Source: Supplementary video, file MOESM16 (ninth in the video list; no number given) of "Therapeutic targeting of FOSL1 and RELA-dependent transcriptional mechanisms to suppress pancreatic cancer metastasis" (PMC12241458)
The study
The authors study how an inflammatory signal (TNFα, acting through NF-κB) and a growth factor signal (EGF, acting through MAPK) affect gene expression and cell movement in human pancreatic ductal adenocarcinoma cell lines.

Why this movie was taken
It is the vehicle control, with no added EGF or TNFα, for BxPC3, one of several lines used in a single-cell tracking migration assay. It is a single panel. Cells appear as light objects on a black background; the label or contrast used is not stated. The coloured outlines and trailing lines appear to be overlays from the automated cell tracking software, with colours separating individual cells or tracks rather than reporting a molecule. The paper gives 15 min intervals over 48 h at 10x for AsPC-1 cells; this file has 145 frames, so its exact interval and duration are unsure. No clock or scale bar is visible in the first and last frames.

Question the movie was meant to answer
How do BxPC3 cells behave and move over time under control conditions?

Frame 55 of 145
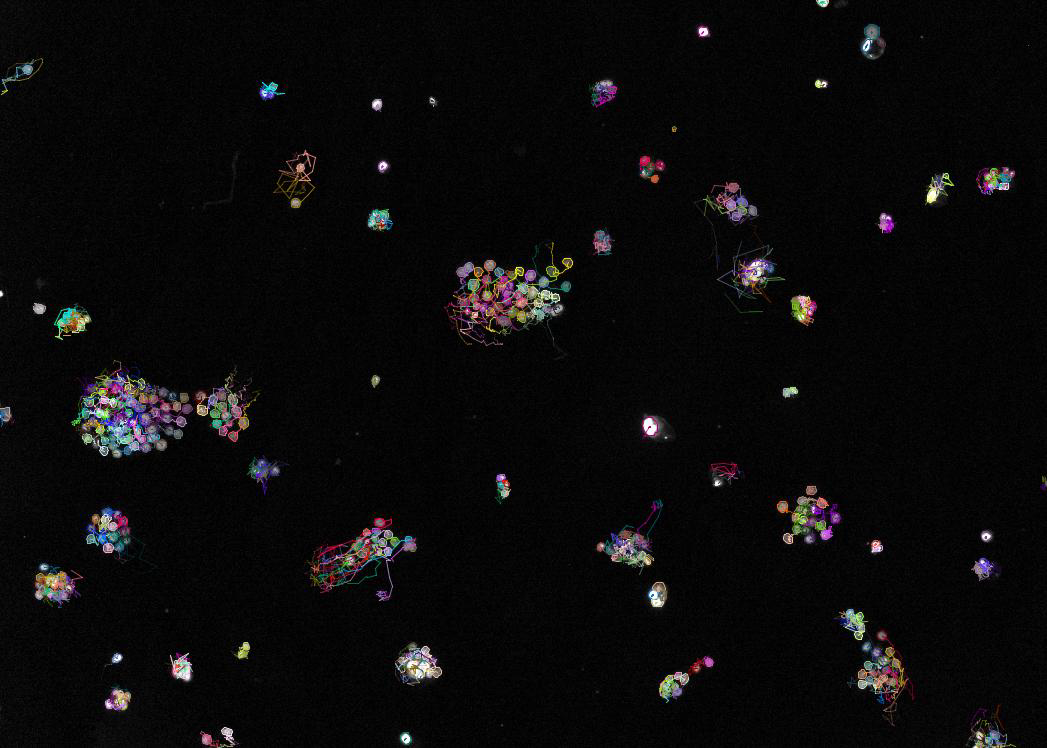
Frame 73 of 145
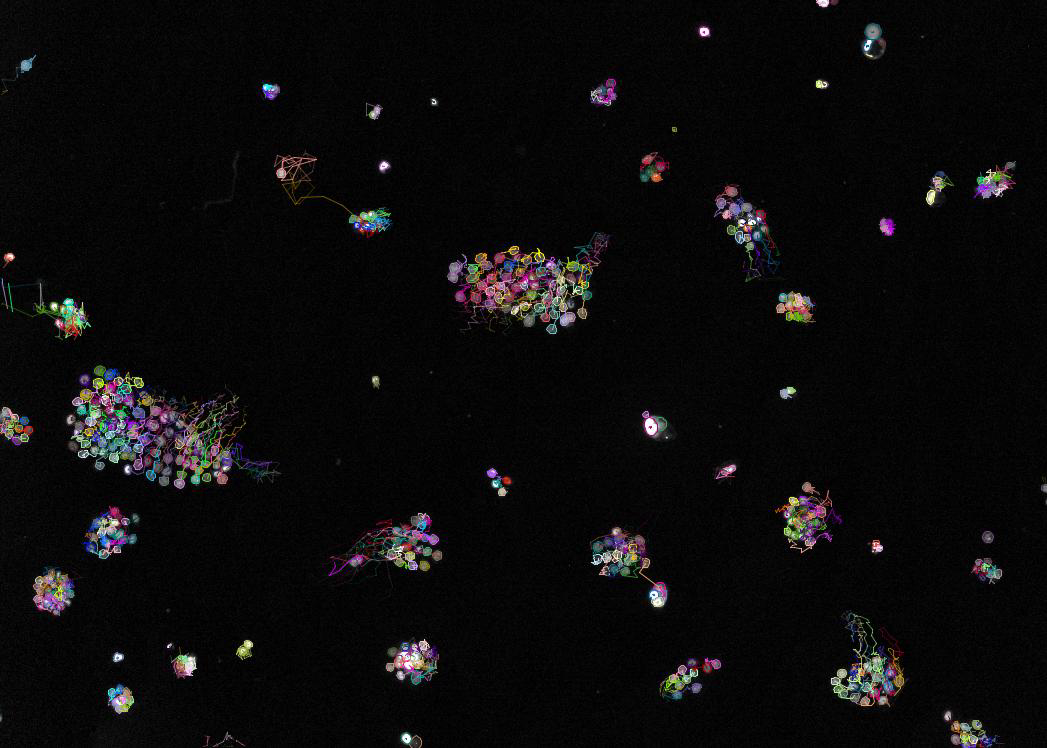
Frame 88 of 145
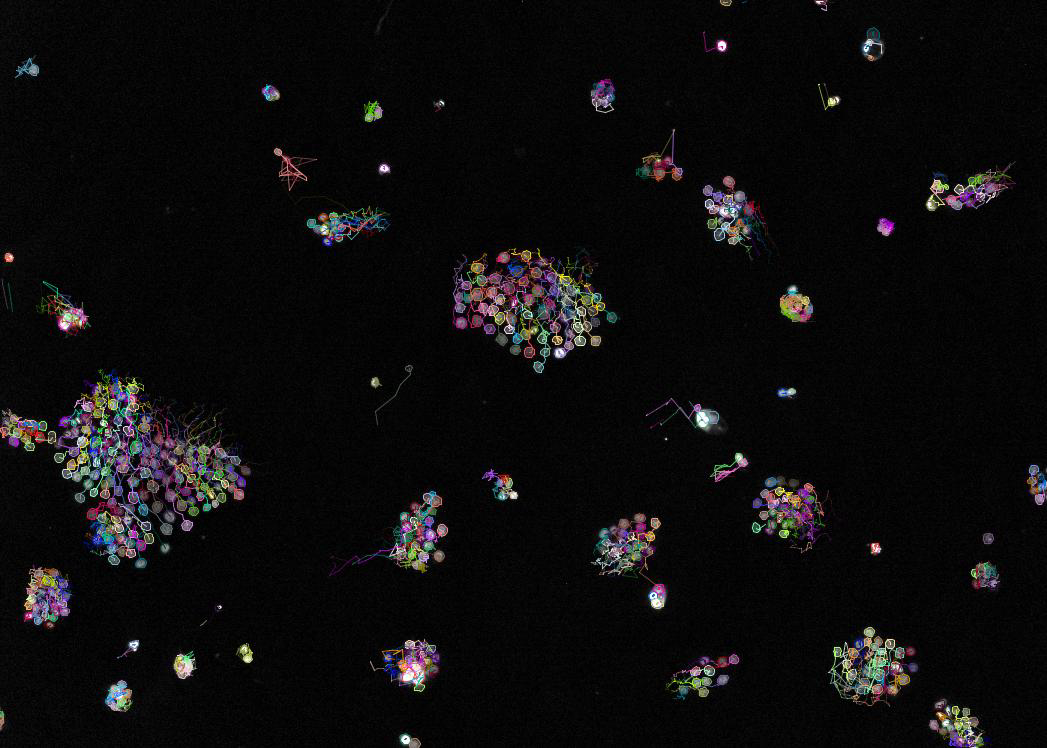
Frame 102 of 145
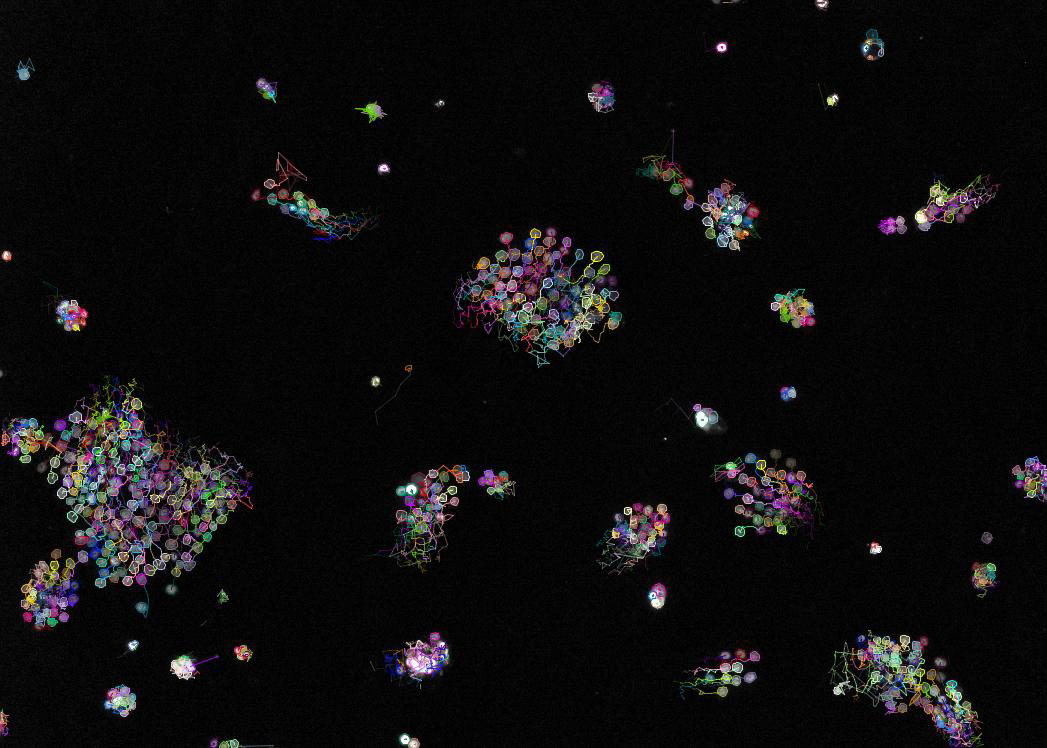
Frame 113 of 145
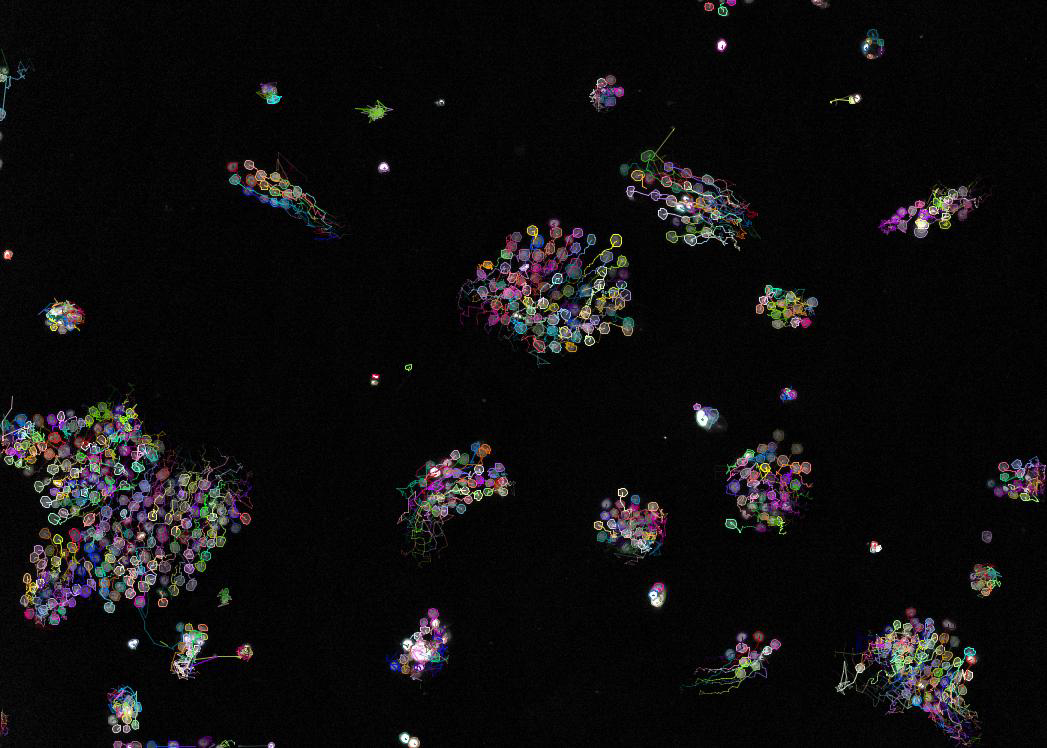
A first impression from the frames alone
An island travels back along the way a recruited single came, to the partner it left behind. One member of the loose pair makes a long arcing run to the small island (about frames 62-70) and stays. The island then elongates and travels leftward as a narrow train, reaching the remaining member of the pair by about frames 102-107. Most neighbouring islands do not share this direction. The arrival may have polarised the island toward the newcomer's side, or the recruit may have left a matrix or membrane trail that guided the group. An attractant from the remaining cell, or chance, could also explain it. The frames show the order and direction; the cause is inference.

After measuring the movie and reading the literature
A still cell island moves after newcomer joins
One small cancer-cell island that had stayed in place for about 65 frames began moving within a few frames of a single cell attaching to its left face, and later absorbed the cells that single had left; but most still islands that gained a cell did not set off (13 of 18), so the arrival is not shown to be the cause.

The test that the causal claim needs, how often quiet islands start moving without a join, matched for time and size, was not run. The nearest available count goes against the claim: of 18 quiet islands that gained a cell, only 5 travelled at least 30 px in the next 20 frames (main 2 of 11, HPAFII 3 of 6, BxPC3 with TNFa and EGF 0 of 1).

What is seen is one event. In the upper left, one cell becomes two that circle loosely. At about frames 62-63 one leaves, crosses empty ground and touches the left face of a compact island at frames 66-67. The island had not travelled before: (+1,+1) px over frames 35-65. It then moved (-69,-9) px over frames 66-96 and stretched into a train. A dead cell nearby stayed put, so the stage did not drift. The reader's refuter, that the island was already moving left, fails.

'Back along the way' is too strong. The island ran due left, about 30 px below the arc by frame 89 and some 36 degrees off the cell left behind. It turned toward the other cells, by then two, only at close range. This weighs against a trail and a long-range attractant. Moving islands in the field do not favour their nearest neighbour (24% of 42 windows within 45 degrees; chance 25%).

A track with no history appears where the recruit was lost and stays at the front. It may be the recruit, but its grey level is lower (57-80 against 87-113), so identity is open.

Heading leans toward the newcomer: 15 of 30 joins followed by movement were within 45 degrees of its side. That screen is post hoc, uncurated, partly repeated on the same islands and biased by the join itself. A second island moved off behind two joined singles, but slowly at first. A third was not clearly set off by contact, and a fourth ran left with no arrival.

I put a spontaneous start at about 45%, the newcomer supplying a front at about 35%, trail and attractant at 10% each. These are judgements.

The source paper uses the films for single-cell speed. The nearest papers I opened cover rotating free islands and footprint memory in single cells. What remains new is one timed example, cause unknown. A test would score joins and matched non-joins from raw nuclei with membrane labels, blind to later heading.

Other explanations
1) The newcomer broke the island's symmetry and supplied a front, about 35%. For: timing and contacted face; a track at the front that starts where the recruit was lost; an island near (665,690), quiet (3 px) until two singles joined, moved only 16 px in the next 20 frames but later 51-65 px per 30 frames with them in front; among joins followed by >=10 px of movement, 15 of 30 headed within 45 degrees of the newcomer's side (main 6 of 10, HPAFII 9 of 19, MOESM17 0 of 1), chance 25%; the 5 quiet-then-moving islands were at 7, 36, 44, 45 and 45 degrees. Against: only 5 of 18 quiet joins led to travel; the screen is post hoc and uncurated, its cut-off is borderline for two of five, some joins involve the same island, and a join pulls the centroid to the newcomer; one of the five (near 344,565) was not clearly set off by contact; five joins were followed by headings over 120 degrees away with >=20 px of movement; teal = recruit is unproven, with grey level not matching.
2) Trail left by the recruit, about 10%. For: front cell near the arc to about frame 77; published for MDCK. Against: the island ran about 30 px below the arc. No substrate imaged, so untestable here.
3) Attractant from the remaining cell, about 10%. For: the island ends there. Against: first heading about 36 degrees off; turn only at close range; moving small islands (>20 px) headed within 45 degrees of nearest neighbour in 24% (42 windows), HPAFII 17% (29 windows), chance 25%.
4) Drift or tracking artefact: excluded for the motion; not excluded for identity after frame 69 (50 px linking and gap closing).

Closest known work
Nearest opened: PMC9943890: freely growing T84 islands rotate in place when small and round and merge on contact. Same: unconfined epithelial islands. Differs: no travel started by a joining single in the passages read.
PMC8257581 (opened): MDCK cells deposit long-lived fibronectin/laminin footprints and return to visited ground. Same: motion toward visited ground. Differs: single cells on micropatterns; collectives only anticipated.
Search summaries only: PMC6110746 (followers elect leaders at a wound margin); PMC7140612 (mesenchymal cells lead epithelial cancer groups); PMC5575354 (theory from contact behaviour to small-group movement); PMC7281339 (BxPC-3 collective and individual migration from spheroids).
Left as new: one timed example of a static island travelling after a single joins, cause unknown.

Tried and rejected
A first merge detector returned 195 events dominated by cells flickering at island edges and was discarded. A stricter one gave no output or missed the target, so its result was not counted; the reason was traced and fixed so that the target is recovered at frame 66. Nearest-neighbour attraction was tested and not found. Nuclear grey level failed as an identity test and, if anything, speaks against teal being the recruit. Retracing of the path is rejected after about frame 77. My first reading, with the newcomer as the leading cause at 45%, was lowered after counting quiet islands that did not set off (13 of 18).

